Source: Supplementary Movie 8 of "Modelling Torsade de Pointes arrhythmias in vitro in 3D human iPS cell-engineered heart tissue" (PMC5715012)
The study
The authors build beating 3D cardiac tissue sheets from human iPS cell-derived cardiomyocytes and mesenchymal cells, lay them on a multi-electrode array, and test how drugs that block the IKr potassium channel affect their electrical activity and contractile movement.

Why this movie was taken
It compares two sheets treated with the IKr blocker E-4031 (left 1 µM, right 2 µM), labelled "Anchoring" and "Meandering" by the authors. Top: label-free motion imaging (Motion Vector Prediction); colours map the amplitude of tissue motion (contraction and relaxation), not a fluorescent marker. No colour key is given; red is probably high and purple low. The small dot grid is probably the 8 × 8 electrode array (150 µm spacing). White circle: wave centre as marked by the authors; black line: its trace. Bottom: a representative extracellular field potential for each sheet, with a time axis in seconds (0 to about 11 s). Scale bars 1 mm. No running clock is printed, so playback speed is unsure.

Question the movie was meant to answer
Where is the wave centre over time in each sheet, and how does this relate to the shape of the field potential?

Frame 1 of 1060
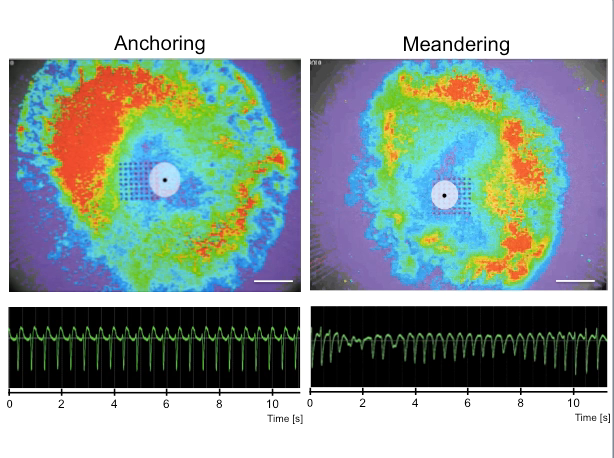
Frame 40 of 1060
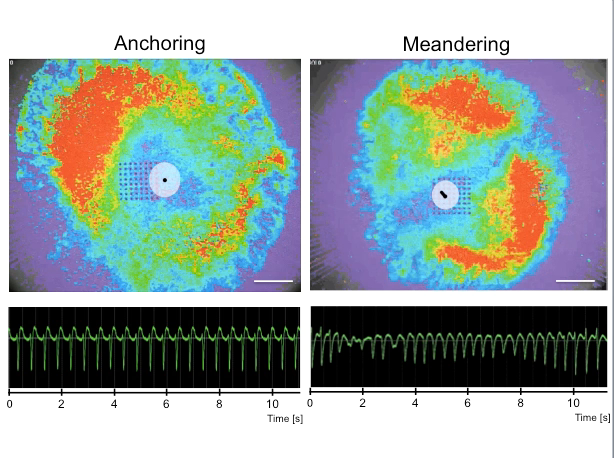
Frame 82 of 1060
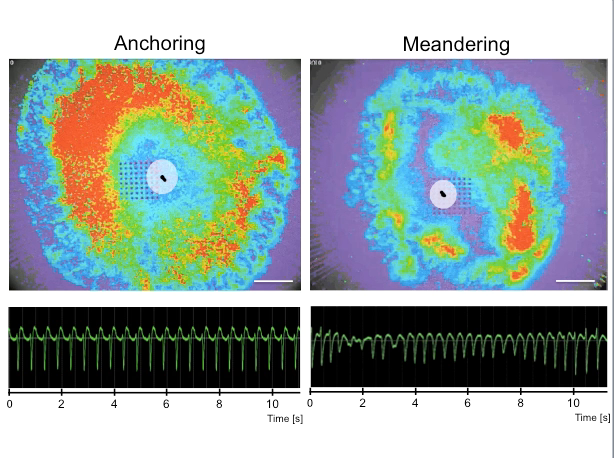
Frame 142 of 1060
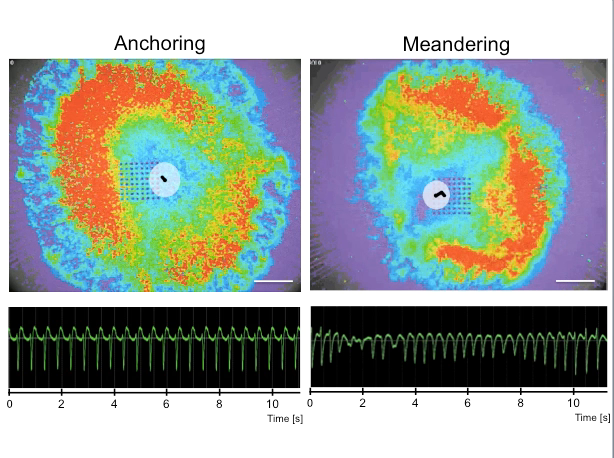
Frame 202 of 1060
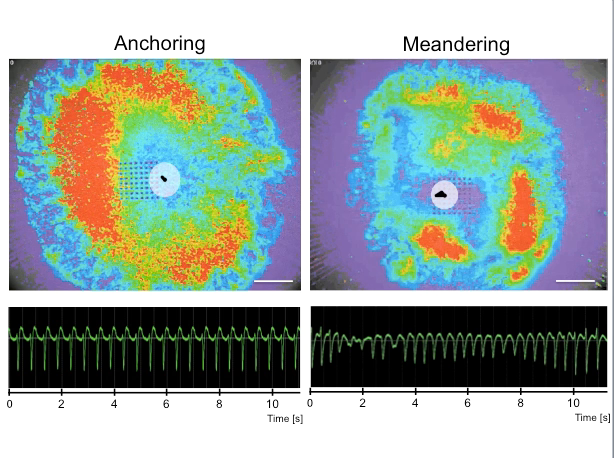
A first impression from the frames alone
At matched phase, the meandering core may hop between two nearly fixed pivots. Seen: in every second map the centre is almost unmoved at frames 1, 82 and 202 (within about 0.05 mm). It passes an intermediate site at 322, then clusters within about 0.2 mm from 442 to 804, roughly 0.7 mm from the first site. Many of the large excursions (262, 502, 619) fall in the maps between. Inference: since maps two steps apart resemble opposite halves of one beat, this series compares similar phases. The core then looks like serial anchoring: hold, short transit, hold, with the second hold about as tight as in the anchoring sheet. The out-and-back path may be the tip circling within each turn, or a centre-finding bias that depends on phase. The summary proposed a same-phase comparison; this is a rough version from the printed maps. Limits: the map interval before frame 202 is not confirmed, and positions were estimated by eye.

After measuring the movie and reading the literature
One home site, not two, for a wave
In one drug-treated sheet of beating human heart cells, the centre of the rotating wave did not switch between two lasting resting places: it mostly sat at one spot and six times in 45 seconds made a short trip toward the same side, at best pausing briefly on the way.

The reader saw that in every second map of the drifting sheet the marked wave centre forms two tight groups. That is real: maps 1, 3 and 5 agree within about 0.05 mm, maps 9, 11, 13 and 15 within about 0.2 mm, and the two groups are 0.71 mm apart. Simple random paths rarely do this (0.3-0.6%), though the parity was chosen afterwards.

The reading as hopping between two pivots at matched phase is not supported. Two tests come first as missing: there is no voltage or signed motion, and only 8 of 18 maps can be timed. Those that can, against Movie 7 of the same sheet, show maps 5-9 at 0.1 s steps. The sheet beats at 2.3-3.0 Hz, so alternate maps are about half a turn apart. They look alike because colour is unsigned speed with two peaks per beat. If the first maps share that step, the first 'hold' is one turn.

Movie 7 gives a longer test. I tracked the quietest area averaged over one turn. It falls within 0.1-0.2 mm of the authors' two sites. It spends 69% of the time within 0.25 mm of one home site, with a hold of up to 8.3 s within 0.2 mm. Six excursions go up-left; one separate departure goes down. Along the way out the core moves at 1.2-1.4 mm/s against 0.5 at home, with no slowing at the distance of the second group.

Evidence the other way: 3 of 6 excursions include a pause of 0.8-1.1 s within 0.2 mm, including the Movie 8 one. They are much shorter than home holds and not all in one place. A brief second pivot is therefore unlikely but not excluded. The quick returns could be re-formation of the wave or the tracker switching between quiet areas.

This is one sheet. A second meandering sheet, Movie 6, shows no such home site, and no pinned sheet could be tracked as a control.

The paper plots the trace and lists most of these drifts without a dwell analysis. Pin-drift-pin motion is already known in myocyte layers (PMC3174161), so what remains is a small new case. A caution: the field potential under the right-hand sheet appears to come from 34.8-45.6 s, before the timed maps.

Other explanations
1. True two-pivot hopping, about 12%. For: odd-map grouping beats two simple nulls; 3 of 6 excursions have a short pause, two of them (31.4, 50.2 s) about 0.3 mm apart; weak histogram bump at 0.6-0.9 mm. Against: phases not matched; no speed dip at that distance; only 2 of 6 excursions spend 0.4 s or more at 0.6-0.8 mm; pause sites differ.
2. Chance and choice of parity in 15 hand marks, about 30% as a contributor. For: one parity only, post hoc. Against: 0.3-0.6% under the nulls.
3. Half-turn sampling bias or real tip circling causing the zigzag, about 50% as a contributor. For: the averaged core moves smoothly where marks zigzag; single-map cores in Movie 7 are slightly closer at 0.2 s (0.35 mm) than at 0.1 or 0.4 s (0.39, 0.42 mm). Against: small differences; the two cannot be separated here.
4. Uniform meander without a preferred site, about 5% for this sheet. Against: strong home peak at every window and mask tried. It does describe Movie 6.

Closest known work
PMC3174161 (opened, passages) is nearest in kind: it cites myocyte-monolayer experiments and simulations with 'pin-drift-pin' tip motion and alternating drift and pinning. Differs: moving ischaemia-like border, microscopic scale, no IKr block. PMC5715012 (source, opened): same sheet, drifts listed, trace plotted. Left as new: only the count of one home site, occupancy and shared direction in this sheet. PMC7876465 (opened, passages): torsade in guinea-pig long-QT model, mentions drifting or meandering re-entry; no core dwell map in the passages. Abstract only: PMC3071724, PMC9524168, PMC7840178.

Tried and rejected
Automatic disc fit first caught the panel border, fixed in a check. First scroll estimate was aliased, corrected in a check. Timing of all 18 maps by ordered matching not trusted for 10 of 18. First dwell lists split runs and listed only one outside hold; a start-at-every-frame search found more and replaces them. Low-threshold panel tracking was noisier, with jumps of 2-3 mm, but kept a broader home peak and tail. One further departure, near 23.5 s, goes down, not up-left. Every-fourth single-map sampling in Movie 7 gives one main peak with a tail at all four phases, but scatter of several tenths of a mm. Movie 6: top 0.25 mm bin holds 7% versus 26% in Movie 7. Movie 4: partial view, not usable as anchoring control, so the tracker has no pinned control.

